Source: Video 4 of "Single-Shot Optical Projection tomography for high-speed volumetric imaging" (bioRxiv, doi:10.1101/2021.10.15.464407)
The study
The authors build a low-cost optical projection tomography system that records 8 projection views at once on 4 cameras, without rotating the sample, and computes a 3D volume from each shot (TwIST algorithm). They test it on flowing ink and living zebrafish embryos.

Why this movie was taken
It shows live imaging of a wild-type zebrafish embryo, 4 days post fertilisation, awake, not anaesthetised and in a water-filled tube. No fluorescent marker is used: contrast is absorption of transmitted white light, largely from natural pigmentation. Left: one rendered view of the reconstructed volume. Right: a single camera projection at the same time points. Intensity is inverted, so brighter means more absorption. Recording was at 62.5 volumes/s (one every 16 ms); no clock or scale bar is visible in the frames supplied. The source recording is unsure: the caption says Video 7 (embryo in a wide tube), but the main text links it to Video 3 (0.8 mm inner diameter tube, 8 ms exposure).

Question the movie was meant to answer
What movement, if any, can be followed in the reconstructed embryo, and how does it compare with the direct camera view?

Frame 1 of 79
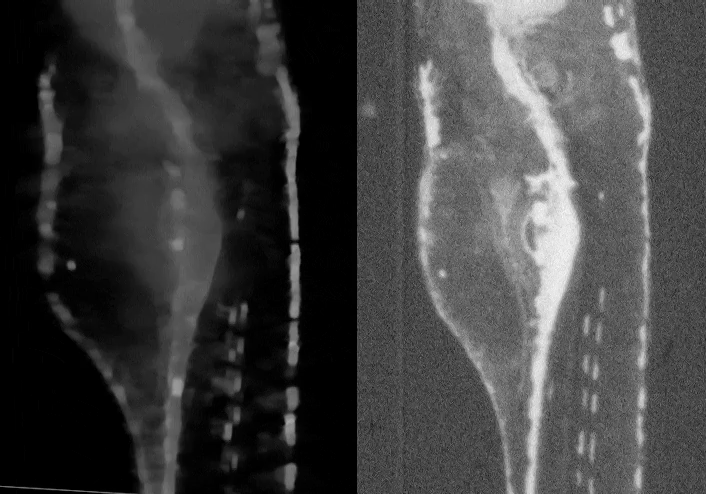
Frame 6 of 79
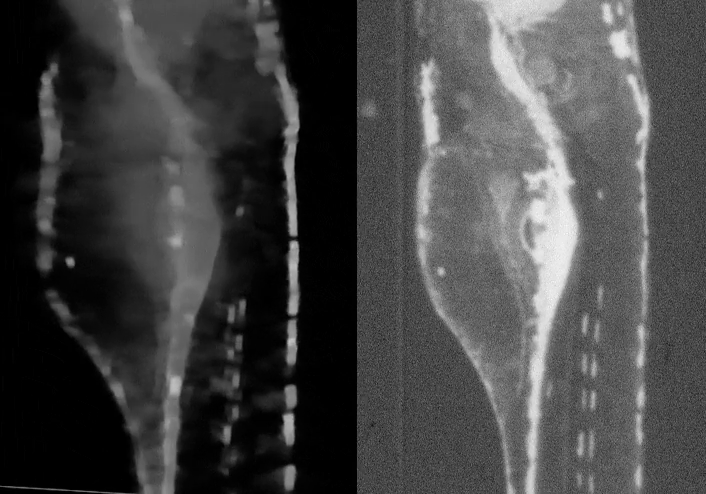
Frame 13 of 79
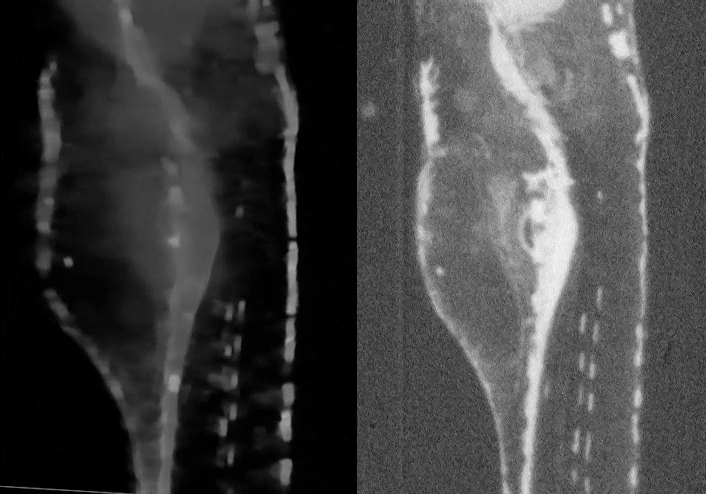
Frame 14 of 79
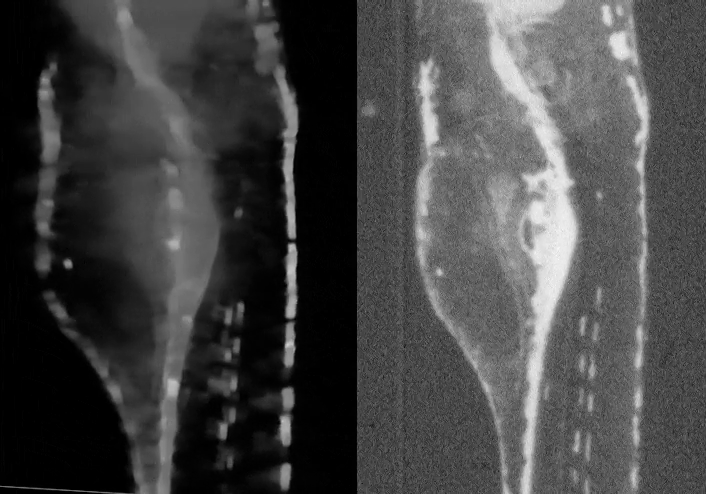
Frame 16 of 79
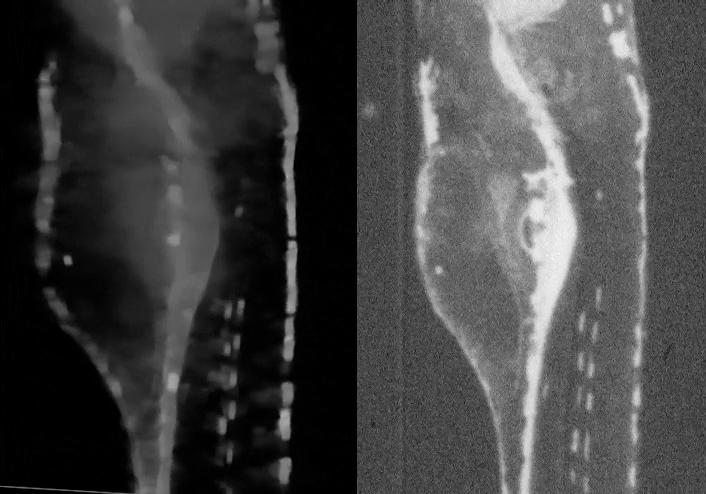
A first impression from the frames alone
The larva beats fins and tail at about 20 per second for the whole movie without advancing. Seen: a band resembling a pectoral fin crosses the flank about once every three frames. The rear trunk swings with it, the head end moves much less, and the body rocks headward and tailward but stays in place. Specks in the water or on the optics in the camera view hold their position while the larva moves, so camera shake is an unlikely cause. Known: open-water slow swimming by larvae couples fin beats to shallow tail bends but comes in short bouts, and fins also stir water over the skin for gas exchange. Inference: more than a second of unbroken beating in a narrow tube may be ventilation, or swimming against a restraint. The background mentions no such activity.

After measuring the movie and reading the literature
Larva in narrow tube swims nonstop without advancing
One four-day-old zebrafish in a narrow water-filled tube beat a side fin and its tail together about 20 times a second through a whole 1.26-second movie, many times longer than published open-water swim bouts, yet shifted along the tube by only about one pixel.

The movement is real in the one larva recorded: it swims throughout and gets nowhere. Why is untested. No file varies tube width, age, oxygen or buoyancy, and none shows a paralysed larva.

After registration on the head, a fin-shaped bar just headward of the yolk brightens and fades at 20.44 Hz, the trunk rocks along its axis at 20.40 Hz and the tailward body sways at 20.40 Hz, each far above 300 frame shuffles. In 74 of 74 two-cycle windows fin amplitude stays at or above 0.88 of its median, about 26 cycles in all. The tail is less steady, dropping to 0.31 near frame 49. Mean position shifts by about one pixel.

Vibration is unlikely. The fixed line and rendered box lack the rhythm. Sway has a node at mid-trunk and grows tailward. Video 3, apparently the same volumes, shows a bend running head to tail in dorsal and ventral views, and in Video 5 the rate slides from about 22 to 18.5 Hz. Some measurements are less tidy: phase in the left render alone points the other way, Video 3's side views show the rhythm weakly, and two of six Video 5 windows have disordered phase. A true rate of 42 Hz folded by sampling is therefore disfavoured, not excluded. The heart, at 2.65 Hz elsewhere, is separate.

Duration is the unusual part. Published larval slow swims last 147 ms at 28 Hz; at 4 dpf a free bout averages 93 ms and covers 1.24 mm. This is at least eight times longer. Yet episodes of a few seconds are normal at 2-3 dpf and give way to short ones by 4-5 dpf, so slight immaturity might suffice.

Of the reader's two readings, swimming against a restraint is favoured at about 55%: the tube is 0.8 mm wide in the text, the body roughly 0.5 mm deep by my estimate, and a free swimmer would hardly hold to about 2 um. Contact is not seen. Ventilation is weaker, because low oxygen raised fin-only behaviour. Sinking was not considered by the reader: the long axis is vertical, so the larva is probably nose-up and may be working against gravity.

The paper says the embryo could swim and mentions its heart. I found no rate, fin movement, duration or lack of progress in the passages, legends and figures I checked. Nearest known is the fin-and-tail slow swim reviewed in PMC4097112. What remains new is one unusually long, stationary example: modest, and mainly useful as evidence that this recording resolves fin and tail movement as well as the heart.

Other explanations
1. Immature long-episode ('burst') swimming, about 45% as a contributor to the DURATION (compatible with restraint). For: PMC7029186 describes episodes of a few seconds at 2-3 dpf, replaced by trains of hundreds of ms by 4-5 dpf, and 20-40 Hz bends at 4 dpf. Against: free 4 dpf bouts average 93 ms. Test needed: same larva in open water; not available.
2. Holding station against sinking in a vertical tube, about 25%. For: image y is the vertical axis, so the larva is probably nose-up; larvae tend to sink between bouts. Against: a balance to about 2 um in 1.26 s would be very exact. Swim bladder state unknown.
3. Ventilation in stale water, about 15%. For: low oxygen increases fin bouts. Against: that effect was specific to fin-only behaviour; here the tail beats too. Oxygen unreported.
4. Vibration of tube or camera, under 3%. Against: fixed line still, non-rigid motion, travelling wave, drifting rate.
5. Aliased 42 Hz beating, about 8%. For: sampling permits it. Against: the wave would run tail to head; published fin rates are near 28-30 Hz. Note 20.4 Hz is itself below that published mean by about two standard deviations.

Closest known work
Nearest opened: PMC4097112 (Hale 2014, passages), reviewing Green et al. 2011 (not opened). Same: larval fins beat with the axis in slow swimming and serve skin respiration. Differs: bouts 147 +/- 26 ms at 28.2 +/- 3.5 Hz, about five beats; here at least 1.26 s, about 26 cycles, 20.4 Hz, stationary.
PMC7029186 (passages). Same: 20-40 Hz tail bends in head-embedded 4 dpf larvae; episodes of a few seconds at 2-3 dpf. Differs: agarose; no fin analysis in the passages read.
PMC6783269 (passages). Same: fins and body used together to climb. Differs: 93 ms, 1.24 mm bouts at 4 dpf.
PMC10849565 (passages): sinking larvae swim more often, more nose-up.
PMC3281131 (opened; little relevant returned).
PMC13678715 (abstract only): long bouts in the dark.
Left as new: one example of unbroken fin beating coupled to the tail for about 26 cycles in an unembedded larva in a narrow tube.

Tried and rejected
Phase-correlation tracking was unreliable in the noisy camera view and understated rocking; replaced by subpixel tracking checked on a known shift. Two scripts failed on an unsupported argument. Speck tracking failed. Sideways phase in the oblique camera view did not give a clean wave direction: it rises tailward in the left render (about 80 to 147 degrees, taken alone the wrong way for a head-to-tail wave at 20.4 Hz) and is near standing in the camera view; both mix recoil with bending, so the dorsal and ventral views of Video 3 were preferred. Low amplitude in Video 5 near frames 36-48 and 144-165 cannot be called a pause or ruled out as one, because the tube was being rotated. Whether the two fins alternate could not be seen. No subharmonic near 10 Hz was found in the tail. Searches on restraint and confinement gave no matching report; absence in ten or fewer searches is weak evidence.

